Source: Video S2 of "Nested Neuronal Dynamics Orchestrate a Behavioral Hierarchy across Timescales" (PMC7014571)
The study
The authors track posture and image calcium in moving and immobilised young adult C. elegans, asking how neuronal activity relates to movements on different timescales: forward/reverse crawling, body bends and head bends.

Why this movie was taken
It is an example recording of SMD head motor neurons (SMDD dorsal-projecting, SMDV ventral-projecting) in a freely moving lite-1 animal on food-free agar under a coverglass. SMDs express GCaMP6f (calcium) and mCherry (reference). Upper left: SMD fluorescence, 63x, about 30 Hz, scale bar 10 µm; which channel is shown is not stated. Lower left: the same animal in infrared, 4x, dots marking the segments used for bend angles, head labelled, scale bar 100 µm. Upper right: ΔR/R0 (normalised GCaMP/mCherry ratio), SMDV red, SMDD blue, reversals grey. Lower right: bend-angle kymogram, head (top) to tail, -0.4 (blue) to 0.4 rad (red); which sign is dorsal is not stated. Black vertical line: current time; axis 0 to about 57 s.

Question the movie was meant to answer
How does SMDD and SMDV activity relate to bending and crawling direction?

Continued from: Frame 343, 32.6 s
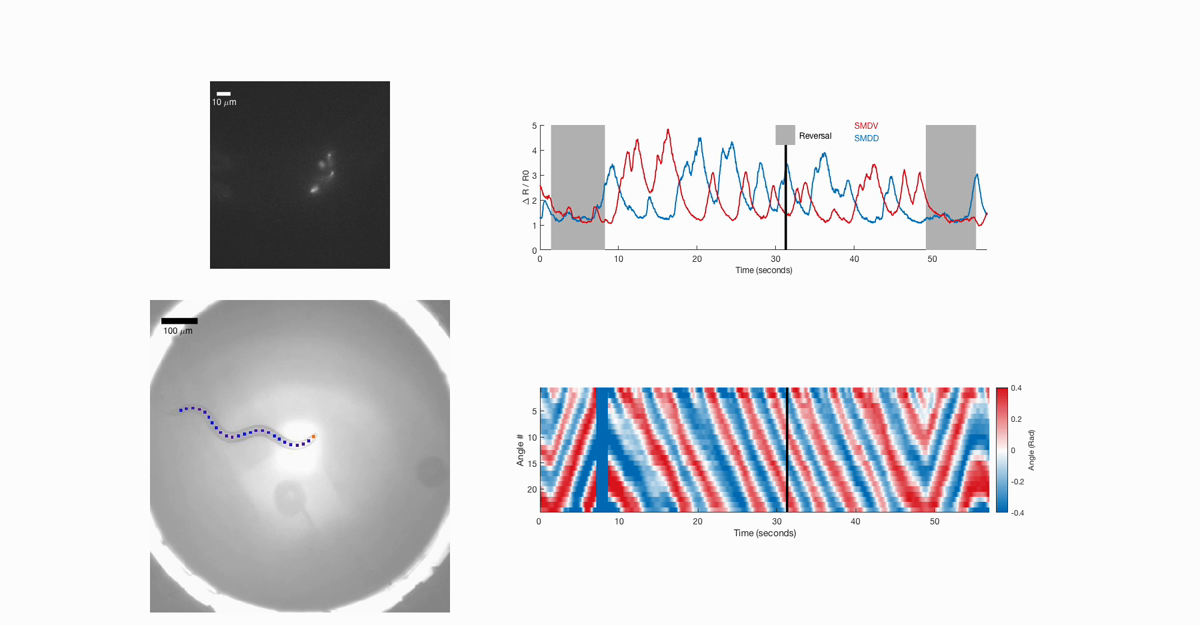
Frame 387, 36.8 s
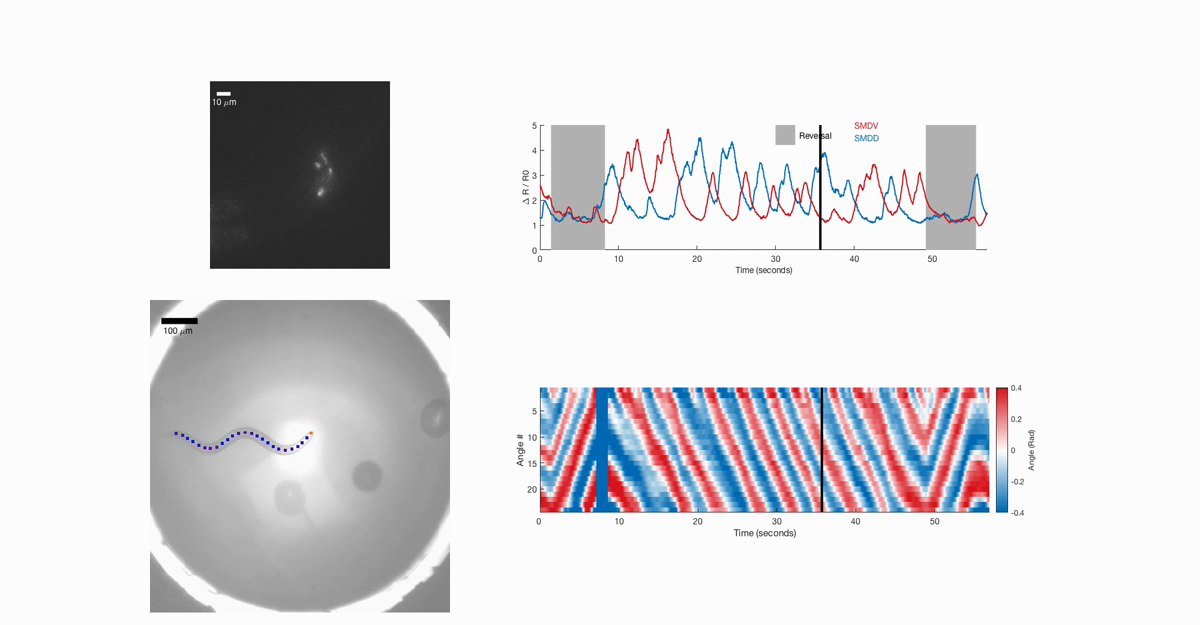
The SMD pair completes another dorsal-ventral-dorsal exchange during forward crawling. On the plot clock (31.4 to about 35.7 s), SMDD falls from its peak while SMDV rises in two humps, about 2.5 near 32.7 s and 2.7 near 33.8 s. SMDV then drops to about 1.3 as SMDD climbs to about 3.5. The head swings to the SMDV-associated side and back as SMDD recovers. The SMDV soma is brightest during its phase, before the SMDD soma regains dominance.

Between the two SMDV humps the head tip briefly straightens and hooks out again, while the neck stays bent to the SMDV side. This is another head cast within one longer bend, and SMDV's notch near 33.1 s comes with it, slightly before the tip is straightest. Feedback from the tip therefore fits poorly as the cause of the notch; a brief lapse in drive to SMDV is more likely. As with SMDD's earlier dip, the partner does not rebound, so only a larger fall accompanies a handover.

Compared at a similar SMDD-high phase, the body axis has turned another 10° or so toward the SMDD side. Dorsal bias and gradual turning therefore continue together, supporting the steering idea without showing that SMDD causes the turn. Body bends still travel tailward.

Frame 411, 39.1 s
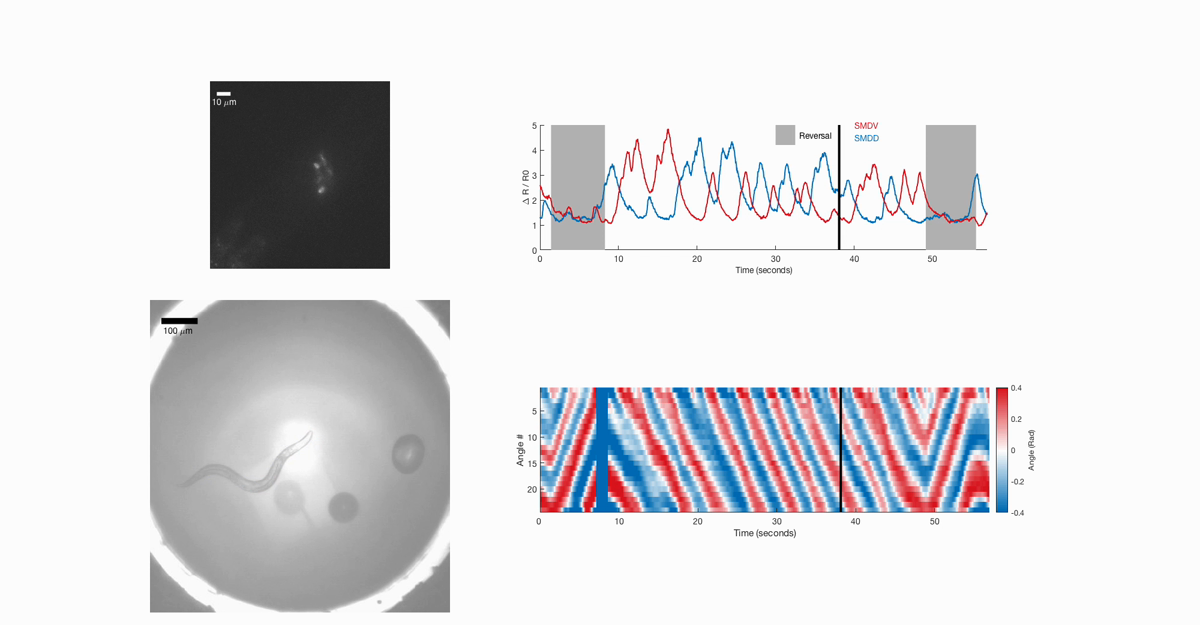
The SMD pair makes an incomplete dorsal-to-ventral handover while the animal crawls forward. On the plot clock (35.7 to about 38.1 s), SMDD peaks near 3.9 at about 36.2 s as the head and neck curve deeply toward the SMDD-associated side. It then falls quickly to about 2.4 and levels off. SMDV rises from about 1.1 only to about 1.7 near 37.5 s and slips back, so the traces never cross. Even so, the head tip turns back toward the SMDV side.

This weakens my idea that a large enough SMDD fall brings a full handover: remaining SMDD activity may hold SMDV down, or the shared drive may still favour the dorsal class. A head swing with so little SMDV calcium suggests that relaxation of the SMDD side, or unseen motor neurons such as RMD, also moves the head.

The dots disappear without another uniform kymogram block, so their loss alone does not prove tracking failure.

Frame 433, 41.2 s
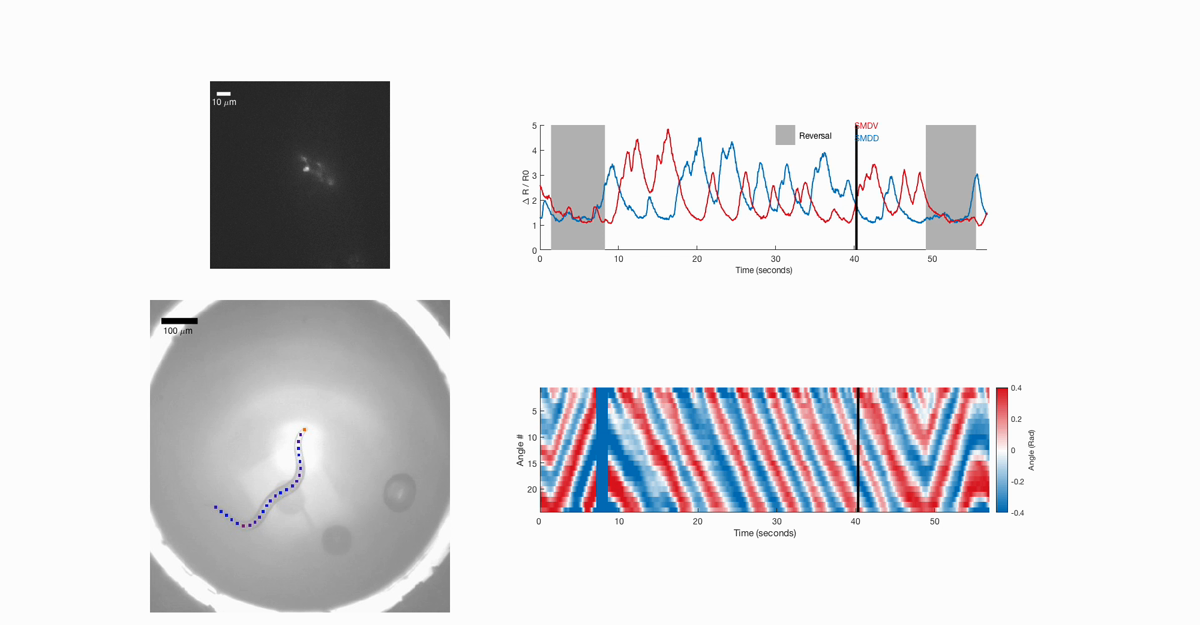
The SMD pair runs a second, smaller dorsal pulse and then hands over to the ventral class while the animal keeps crawling forward and turning. On the plot clock (about 38.1 to 40.3 s), SMDD rises from about 2.2 to 2.8 near 39.2 s as SMDV sinks to about 1.1. SMDD then falls while SMDV climbs, and they meet near 2 at about 40.2 s. The head and neck sweep back toward the SMDD-associated side; the tip then crosses near 39.5 s and is fully hooked the other way by the time the traces meet, as the SMDV soma becomes brightest.

SMDV leaves its floor while SMDD is still near its peak, at a level above the plateau where SMDV's last rise failed. This weakens my suggestion that remaining SMDD calcium held SMDV down: changing drive to SMDV, or feedback from the already swinging head, fits better, although slow GCaMP decay may hide an earlier SMDD drop.

The body axis rotates about 30° toward the SMDD-associated side as the previous large SMDD bend passes along the body, so the turn lags the calcium bias, as it should if head bends set the path that the body follows. Body bends continue tailward, so the forward state is unchanged.

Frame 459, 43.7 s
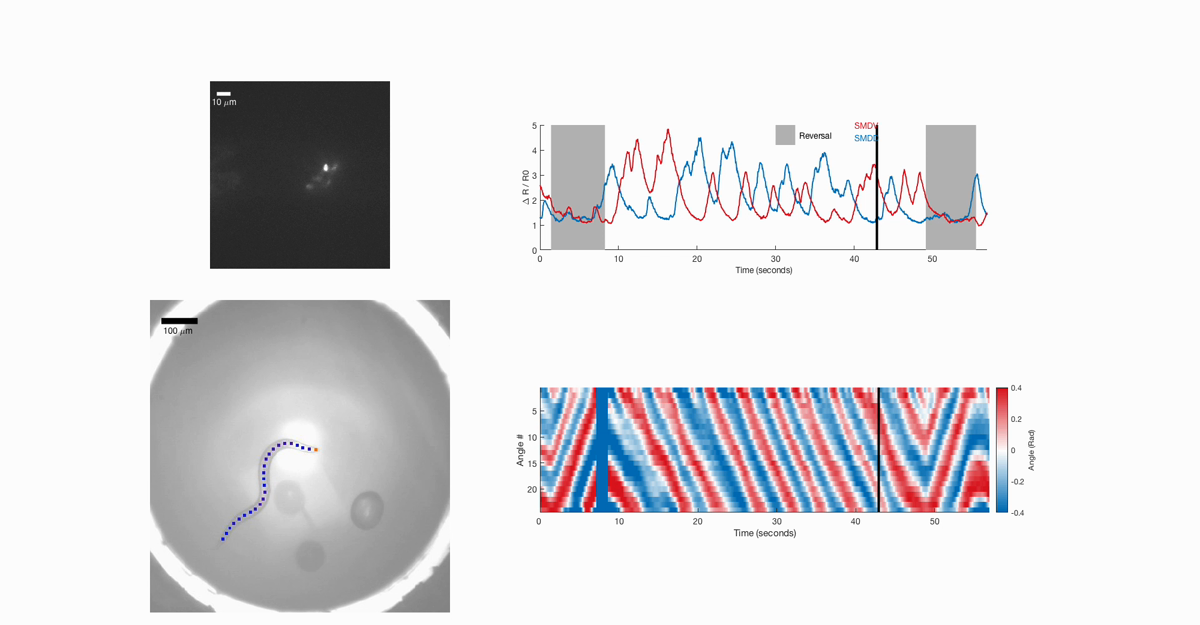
The SMD pair completes its handover to the ventral class, and the animal makes a sustained neck bend while still crawling forward. On the plot clock (40.3 to about 42.8 s), SMDV climbs from about 2 through humps near 2.6 and 3 to about 3.4 near 42.5 s, and starts to fall; this is its highest peak since 16.3 s. SMDD sinks to about 1.1. The neck bends steadily to the SMDV-associated side, curving the front through roughly a right angle, while the head tip hooks, partly straightens near 41.3 s, hooks again and then straightens as older bends move tailward. The SMDV soma remains brightest throughout.

This mirrors the earlier SMDD-dominated bend near 20 s and supports a slow steering bias that can switch sides within one forward run. The body's turn toward the SMDD side comes to a stop by about 42 s. SMDV's small dip near 41 s coincides with the tip's partial straightening and again brings no SMDD rebound, as in the earlier head casts, so SMDD probably lacks excitation or remains inhibited.

SMDV keeps climbing while the tip straightens and the neck stays bent, so its calcium follows the neck rather than the nose. Whether SMDV drives this bend or neck feedback prolongs SMDV activity cannot be told from the timing here.

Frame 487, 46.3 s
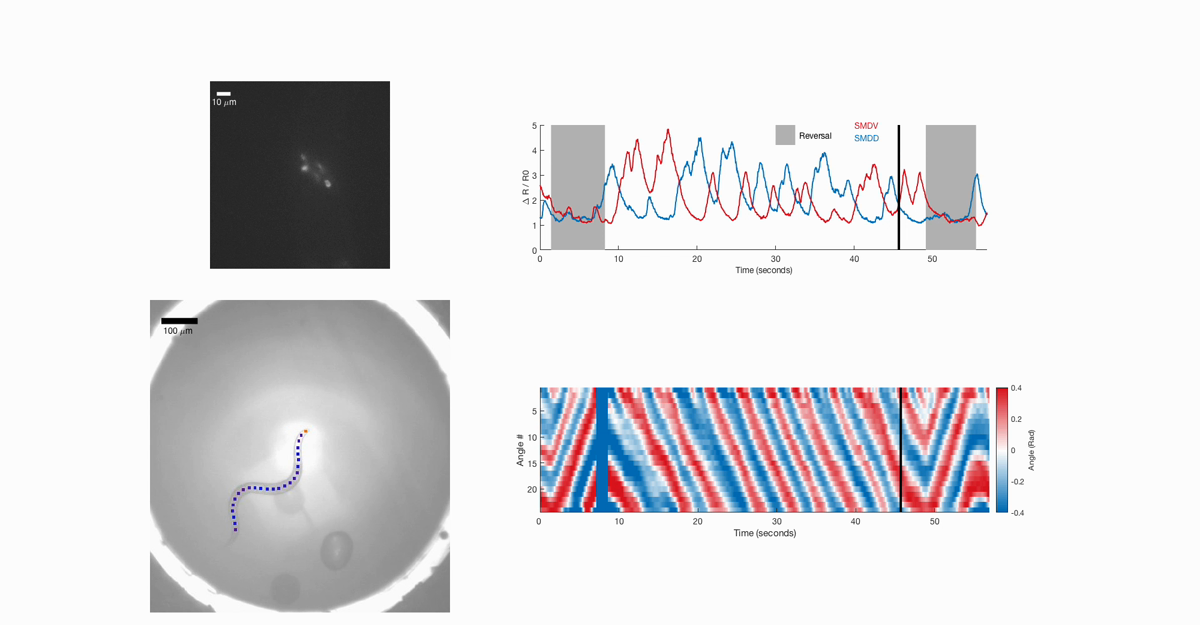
The SMD pair passes activity from ventral to dorsal and begins to pass it back, as the animal makes one quick head swing during forward crawling. On the plot clock (about 42.8 to 45.6 s), SMDV falls to about 1.5. SMDD leaves its floor about a second after that fall begins, peaks near 3 at about 44.7 s and drops to about 2 as SMDV starts up again. The head and neck bend toward the SMDD-associated side, then the tip turns back near 45 s; the SMDD soma becomes brightest during its pulse.

The tip is already hooked to the SMDD side by about 43.2 s, while SMDD is still near its floor, and SMDD rises as the bend reaches the neck. SMDV-side relaxation, RMD or a shared drive probably starts the swing, with SMDD reinforcing it or answering neck contraction, although calcium imaging cannot time this onset precisely.

The body axis now rotates about 20° toward the SMDV-associated side, following the large SMDV bend and reversing the long turn the other way. That reversal strengthens the steering idea. SMDD's brief single pulse fits a ventral bias around a preserved rhythm. Body bends still travel tailward, with no sign yet of the coming reversal.

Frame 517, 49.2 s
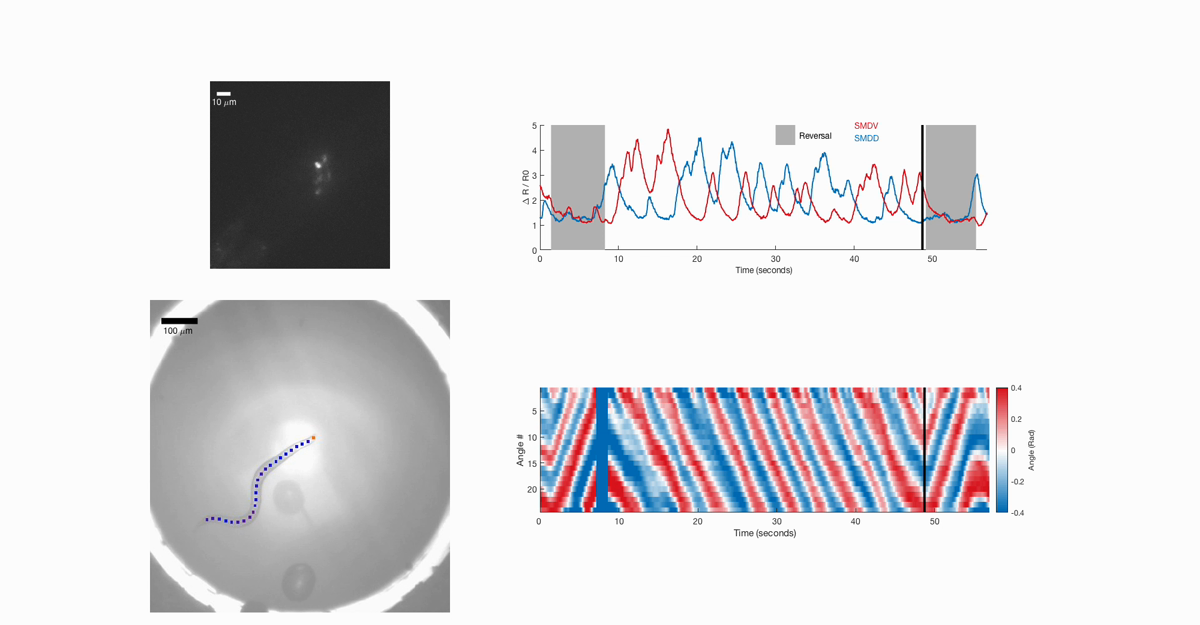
The SMD pair loses its alternation at the end of the forward run, just before the next scored reversal near 49.2 s. On the plot clock (45.6 to about 48.8 s), SMDV peaks near 3.2 at about 46.4 s, drops to about 1.9 and peaks again near 3.1 at about 48.4 s, while SMDD sinks to about 1.1 with no pulse between. The head tip bends to the SMDV-associated side, swings right across to the SMDD side near 47.2 s and returns with the second peak, while the neck never bends clearly to the SMDD side; the SMDV soma stays brightest.

The two SMDV peaks are only 2 s apart, about half the usual cycle, so this looks like a large head cast that is not passed to the body as a full wave. A large SMDV fall therefore does not by itself bring a handover, which weakens simple release from inhibition. The tip crosses fully with SMDD on its floor, so SMDV-side relaxation or other head motor neurons probably make this swing.

The front straightens and sends little new bending tailward while older bends slow and finish their passage, perhaps as forward drive wanes. SMDV starts falling about 0.8 s before the scored switch. Raised SMDV also preceded the first reversal, but two cases cannot establish a link.

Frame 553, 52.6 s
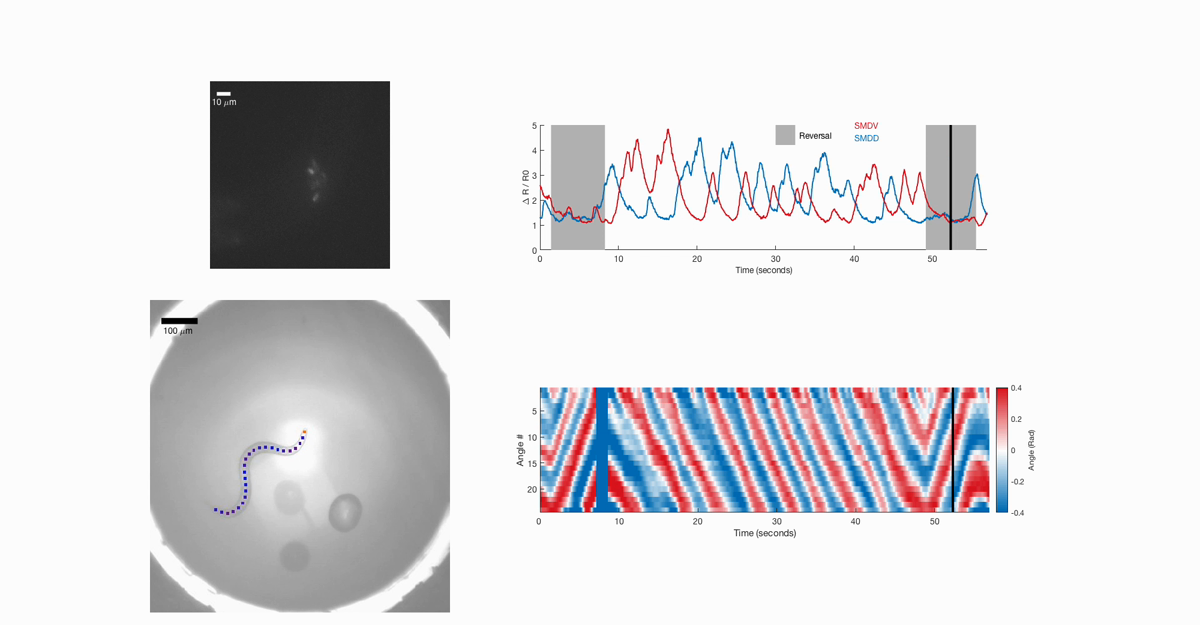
The animal has entered its second reversal, and both SMD classes go quiet while bending continues. On the plot clock (about 48.8 to 52.3 s), SMDV drops steeply to about 1.6 and then drifts to about 1.2. SMDD stays near 1.1-1.4, with only a faint hump where the traces meet near 51.3 s. The soma brightest at the last SMDV peak dims to match its neighbours.

Bends now run from tail to head, and the nearly straight front regains a deep curve as they arrive. This repeats the first reversal and strengthens the link between backward crawling and low SMD calcium. A-type motor neurons probably drive this wave, though they are not imaged.

SMDV's fall brings no SMDD handover, so the reversal state probably inhibits or stops exciting both classes. SMDV's slower tail may be partly calcium clearance and slow GCaMP decay. SMDD pulsed just before the first reversal but not this one, so that pulse is not needed to reverse.

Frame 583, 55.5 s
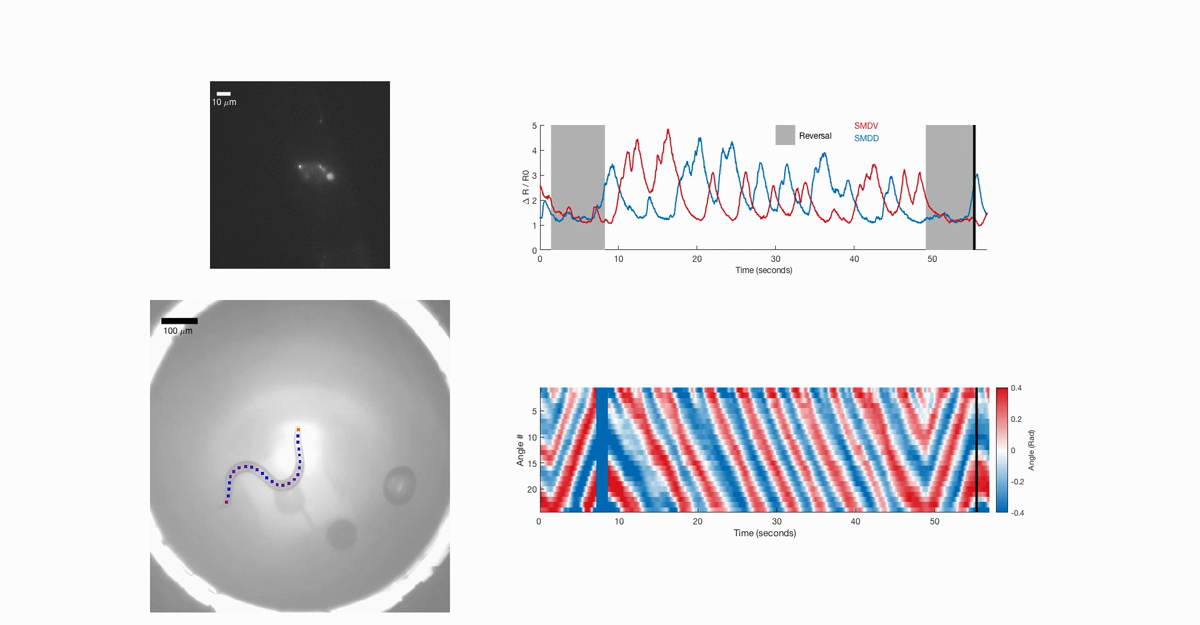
The animal's second reversal slows to an end, and SMDD reactivates alone before crawling direction is scored as changed. On the plot clock (52.3 to about 55.3 s), both classes first stay near 1.1-1.3. SMDD begins rising near 54 s, over a second before the scored end of the reversal, then climbs steeply above 2.5, while SMDV barely moves. The SMDD soma brightens sharply during this rise.

The headward wave slows over the same second to about a third of its earlier speed, so SMDD again returns as backward movement fades. This repeats the first reversal's ending and supports a distinct exit phase, in which SMDD is selectively recruited rather than both classes being released together. As SMDD rises, the head tip is still hooked to the SMDV-associated side and only straightens near 55.3 s, while the neck just behind unbends and passes to the SMDD side. SMDD calcium thus matches the neck, not the tip, and may be preparing a dorsal turn.

Neck feedback could contribute, yet an earlier and deeper negative bend reached the front during this reversal with almost no SMDD rise. Feedback alone therefore fits poorly; fading reversal-state suppression or new turning drive probably matters too. Two exits do not establish a consistent dorsal preference.

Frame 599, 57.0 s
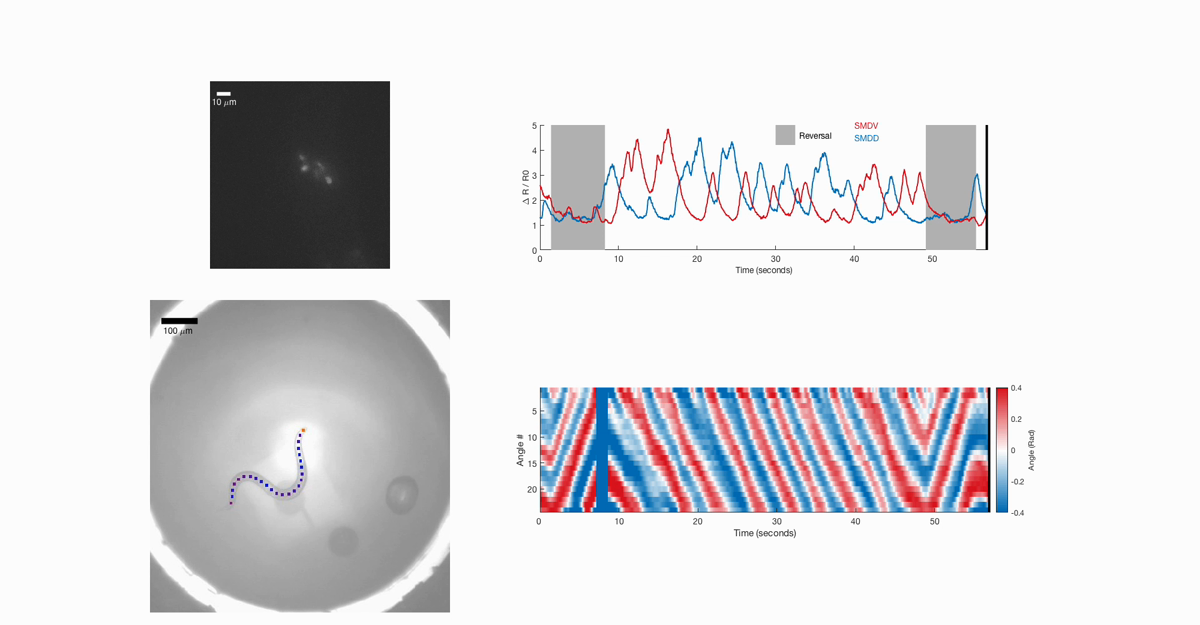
The animal leaves its second reversal into a near-pause, and SMD alternation resumes before forward crawling is clearly under way. On the plot clock (55.3 to 57 s), SMDD peaks near 3 at about 55.6 s, just after the scored switch, then drops quickly to about 1.5. SMDV dips to its floor near 1 around 56 s, then climbs until the traces meet near 1.5. The SMDD soma fades to match its neighbours. The body holds almost the same set of bends, while the head tip hooks weakly toward the SMDD-associated side, then turns the other way as SMDV rises.

The head and its SMDs are thus oscillating again while the body wave is nearly still. Leaving the reversal state, rather than passage of body bends through the neck, seems enough to bring the alternation back.

As after the first reversal, SMDD leads and SMDV follows, but this hook is much shallower, so an SMDD pulse of nearly similar size does not fix how sharply the animal turns. Opposing drive, mutual inhibition or feedback from the swinging head could all produce this handover, and the recording ends before SMDV peaks.

Overall, SMD calcium alternates with head bending during forward crawling, stays low through most of each reversal and returns near its end. It therefore reflects both posture and locomotor state, though cause remains untested.

